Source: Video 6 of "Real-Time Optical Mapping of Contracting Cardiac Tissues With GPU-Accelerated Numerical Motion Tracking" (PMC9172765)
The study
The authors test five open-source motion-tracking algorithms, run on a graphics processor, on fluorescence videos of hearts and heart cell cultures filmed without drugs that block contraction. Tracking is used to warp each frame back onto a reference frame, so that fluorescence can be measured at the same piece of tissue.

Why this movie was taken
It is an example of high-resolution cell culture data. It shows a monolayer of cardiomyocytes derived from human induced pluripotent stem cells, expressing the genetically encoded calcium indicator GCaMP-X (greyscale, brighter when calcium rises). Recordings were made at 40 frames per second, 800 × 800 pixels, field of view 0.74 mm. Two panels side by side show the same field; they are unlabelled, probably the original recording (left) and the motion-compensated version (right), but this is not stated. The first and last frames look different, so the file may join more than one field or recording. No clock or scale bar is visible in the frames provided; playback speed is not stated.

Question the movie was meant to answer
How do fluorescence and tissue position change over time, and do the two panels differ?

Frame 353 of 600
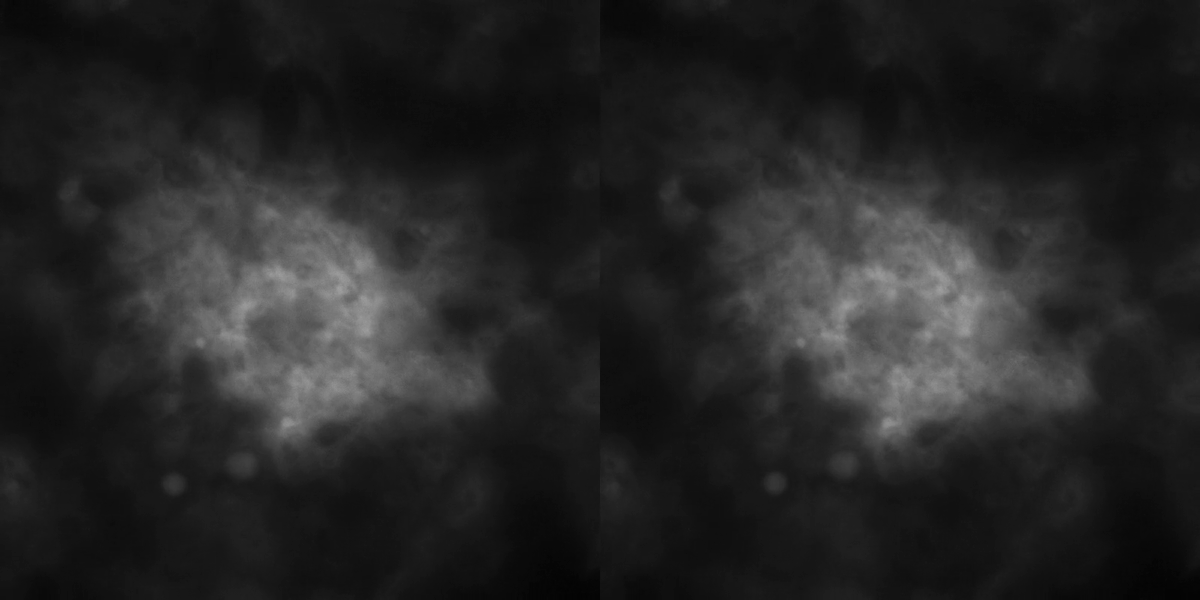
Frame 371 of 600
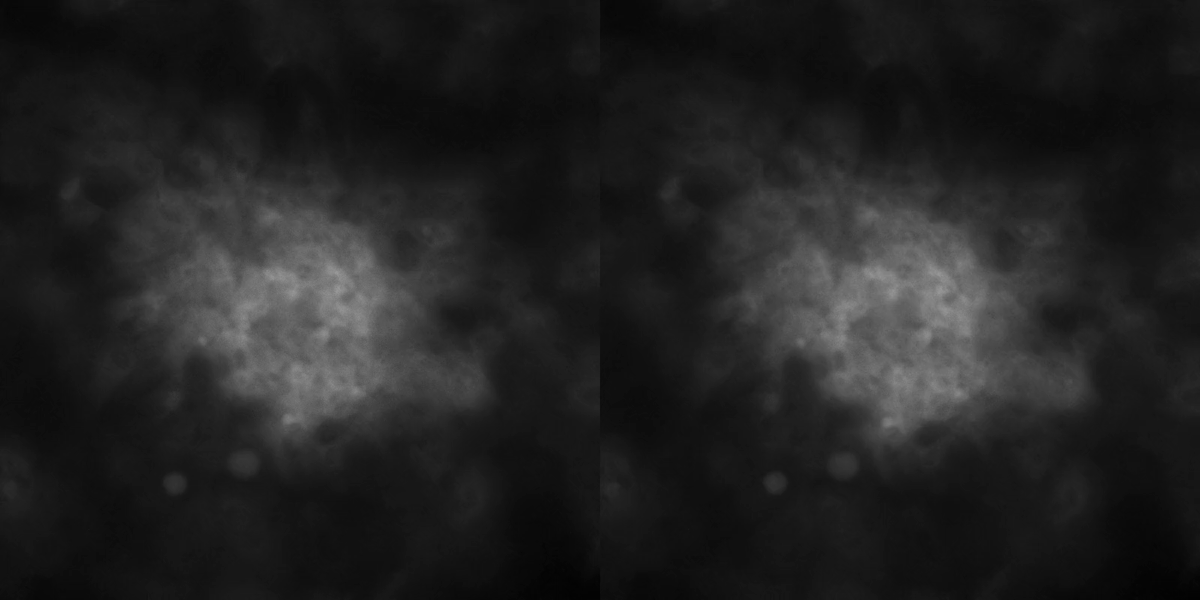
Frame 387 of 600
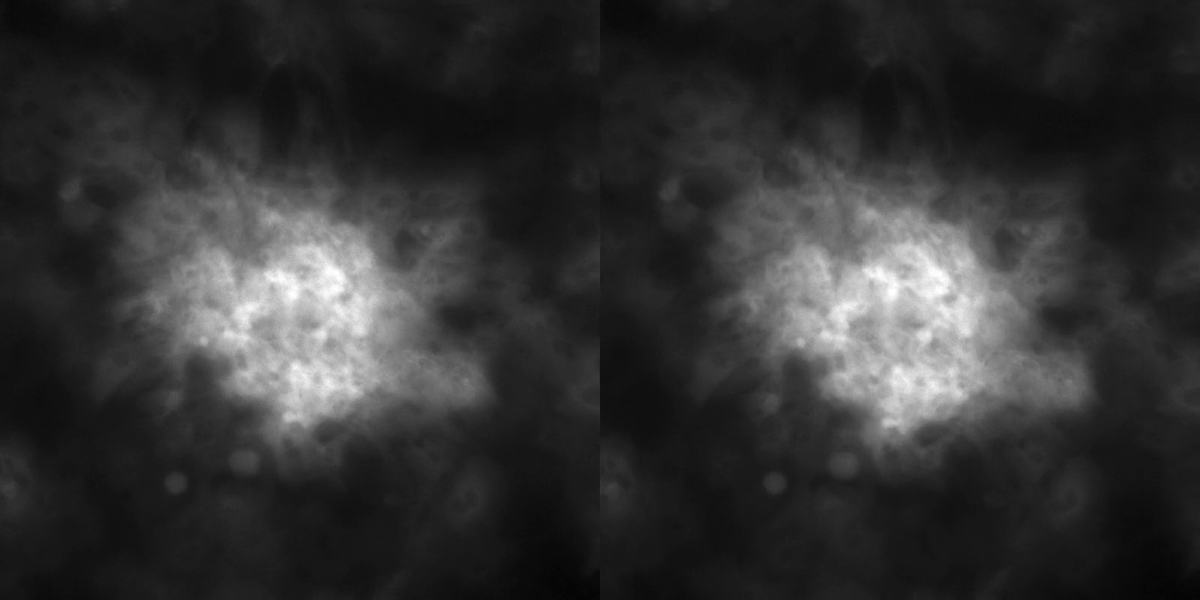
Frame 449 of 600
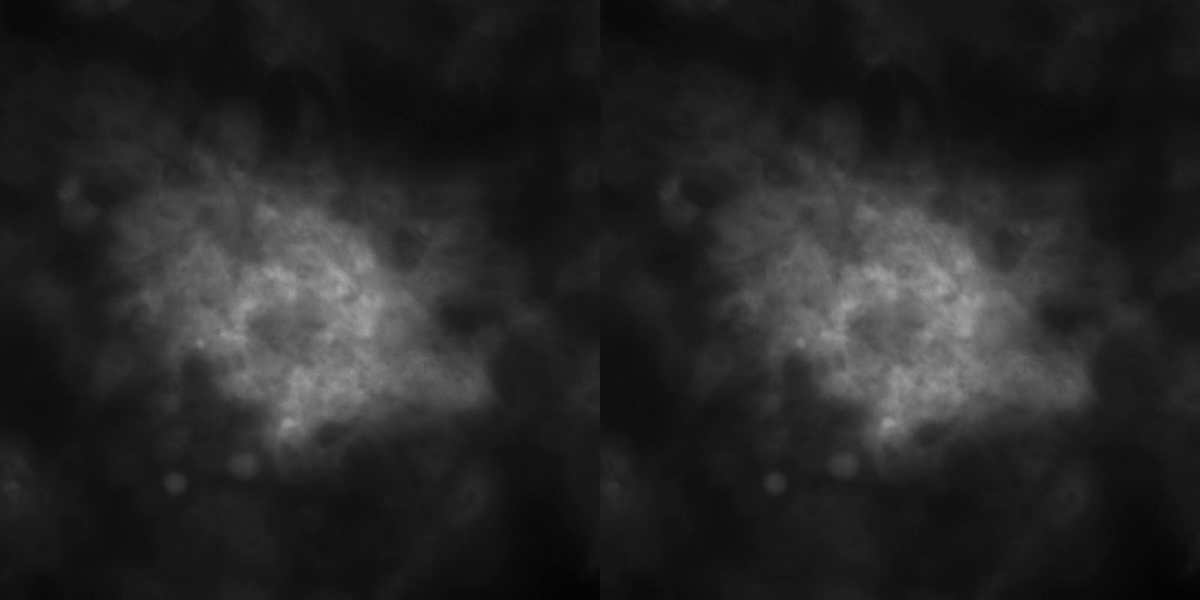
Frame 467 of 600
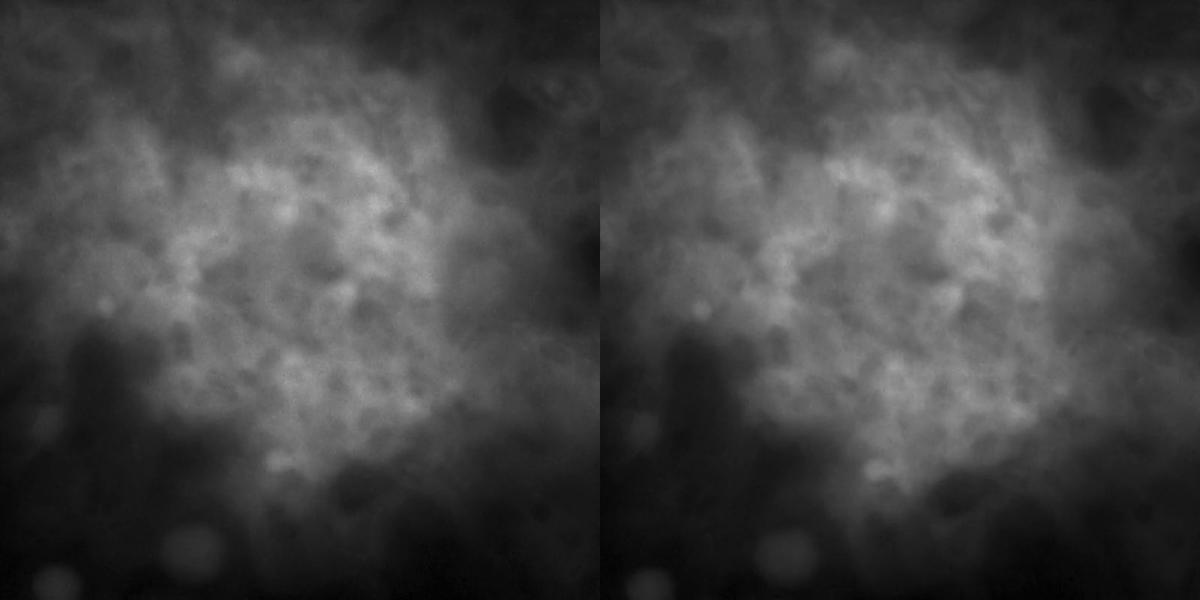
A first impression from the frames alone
The island's core fills with calcium early and empties first, in every beat. Seen: the dim core brightens almost to ring level early in each upstroke (327, 371, 467, 515, 568). It is darker than the ring again while the ring, lobe and flank still hold signal (336-344, 397, 439-449, 491, 534, 584). My notes put half decay at about 28 frames after onset in the core and about 35 at the outskirts. Known: conduction across 0.74 mm in such monolayers should take about a frame or less, too little to explain a lag of several frames, and a pure delay would not shorten the transient. Inference: the island may contain a regional gradient in calcium handling, with a core of faster, perhaps more mature or different-subtype cells. Alternatives are unequal GCaMP-X buffering (less indicator in the core gives a faster transient) and out-of-focus light from a thick cluster.

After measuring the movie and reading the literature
Core's early dimming largely follows tissue squeezing and stretching
In one heart-cell island the middle brightens and dims earlier than its edge in all six beats measured, but in the four beats where movement was also measured the middle was first squeezed by about 10% and then stretched about 8% beyond its resting size, which may account for most of the early dimming, so the movie is not good evidence that its cells clear calcium faster.

What is missing comes first: no reference fluorophore, optical section or contraction block exists here, and the one check of the density explanation in another culture went against it (FluoVolt Video 5: below-baseline fluorescence during residual compaction, 5 of 5 ROIs). The cause is therefore inferred.

The first reader saw correctly. In one island, filmed apparently at two magnifications, the core reaches half-decay before the outskirts in 6 of 6 beats, by about 3-5 frames in a mostly radial gradient that repeats between beats and panels. The core also rises more steeply, leading at half-rise by 0.6-0.9 frame, although all regions start within about 0.2 frame. Conduction is too small an explanation for the decay, and tissue of equal resting brightness elsewhere is slower.

What still frames could not show was the mechanics. In 4 of 4 beats analysed the core loses 8-13% of its area while fluorescence is high, recoils through resting size near frame 24 and overshoots by 7-9% at frame 30; the outermost annulus changes by 1-2.5%. Imposed strain is recovered to about 0.3%, a brightness-only test gives at most 1.5% in recording 3, and at equal brightness core area differs between rise and fall.

Stabilising a video puts each pixel back in place but does not undo the crowding of indicator when tissue is squeezed or its thinning when stretched. Crowding early and thinning late would make a signal appear to fall sooner. Multiplying by relative area leaves 0.3-1.1 frames of the gap to the 150-200 px annulus and 1.2-2.5 to the 200-250 px annulus. Fitted alongside changes in calcium timing, the exponent for the innermost disc is 0.96-1.18, near the expected 1.

Several measurements weaken this. The next annulus gives 0.87-1.97, and dF/F predicts decay better than strain in joint regression. Half-strength correction leaves 54-75% of the nearer gap. Recording 1 is not improved by correction. Cause and artefact are also entangled, because a core with truly shorter calcium would relax first and be stretched. The steeper upstroke survives correction, unexplained. I put deformation as the larger part of 'emptying first' at about 60%, for this island only.

Figure 3, the figure citing Video 6, is an image-size example; Section 4.1 warns about durations and compression generally. PMC10952556 already names contraction-driven density as an artefact source. What remains new is the measured squeeze and overshoot. A calcium-handling gradient is not supported by this movie; a reference fluorophore or lifetime imaging would decide.

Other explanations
1) Truly faster calcium removal in the core (first reader). FOR: steeper upstroke survives correction in 4 of 4 beats; a core with shorter activation would relax first and be stretched, so strain may be consequence as well as artefact; a time-warped outer waveform without strain fits moderately (rms 2.5-4.0 with lag, innermost disc) versus 0.9-1.5 with strain added, one more free parameter. AGAINST: little decay gap left after full correction. About 0.25 as main cause. Untested: no sectioning, markers or second indicator.
2) Mechano-calcium feedback (shortening or stretch altering calcium binding): not separable here; about 0.05.
3) Less indicator, less buffering: brightness-matched pixels elsewhere are slower by 3.3-3.6 frames, about 2 if amplitude is matched too. Wide-field brightness mixes thickness with expression, so a contribution is not excluded; about 0.1.
4) Conduction delay: 10% times differ by at most about 0.2 frame, too little for a 3-5 frame decay lag.
5) Axial motion, defocus or scattered light from a thick cluster: untested; would co-vary with strain and belongs to the optical family of the best explanation.
6) Scaling, saturation or tracking error: unlikely as sole cause, both panels and magnifications agree, but residual tracking error near the core exists.

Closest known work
Nearest: PMC10952556 (passages opened), a review stating that contraction gives higher membrane density per pixel and higher signal, which could contribute to motion artefacts. Same principle; it concerns voltage signals in hearts. Left as new: a measured squeeze-then-overshoot in a GCaMP-X culture island and its size relative to an apparent decay gradient. PMC9172765 (opened, source): generic caution on compression and durations. PMC13250515 (passages opened): lifetime imaging of contracting hiPSC-CM monolayers because contraction changes pixel brightness; a method that could settle this; no core-rim island in passages read. PMC10716988 (passages opened): early shortening then systolic rebound stretch in early-activated ventricular wall; same mechanical pattern at organ scale, from activation delay. PMC5754453 (passages opened): motion and calcium from one fluorescent video; the converse problem. PMC6224482 (passages opened): motion tracking, no density correction in those passages. PMC4290493 (abstract only): calcium kinetics vary between adjacent myocytes in whole heart.

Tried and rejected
Brightness-only explanation: rejected as sufficient by matching, though amplitude matching narrows the gap. Conduction delay: rejected for decay. Spurious strain from brightness: rejected by null (rec. 3 only), positive control and equal-brightness comparison. Generalising the density correction: came out against it. Spread of half-decay in recs 1 and 2 goes 1.74 to 1.74 and 1.97 to 1.74, with r to strain change of -0.27 and -0.51; FluoVolt Video 5 goes the other way in 5 of 5 ROIs. Video 8 viewed only. Eight searches (15, 16, 22, 23, 29, 30, 31, 36) gave no paper on this core-rim pattern.

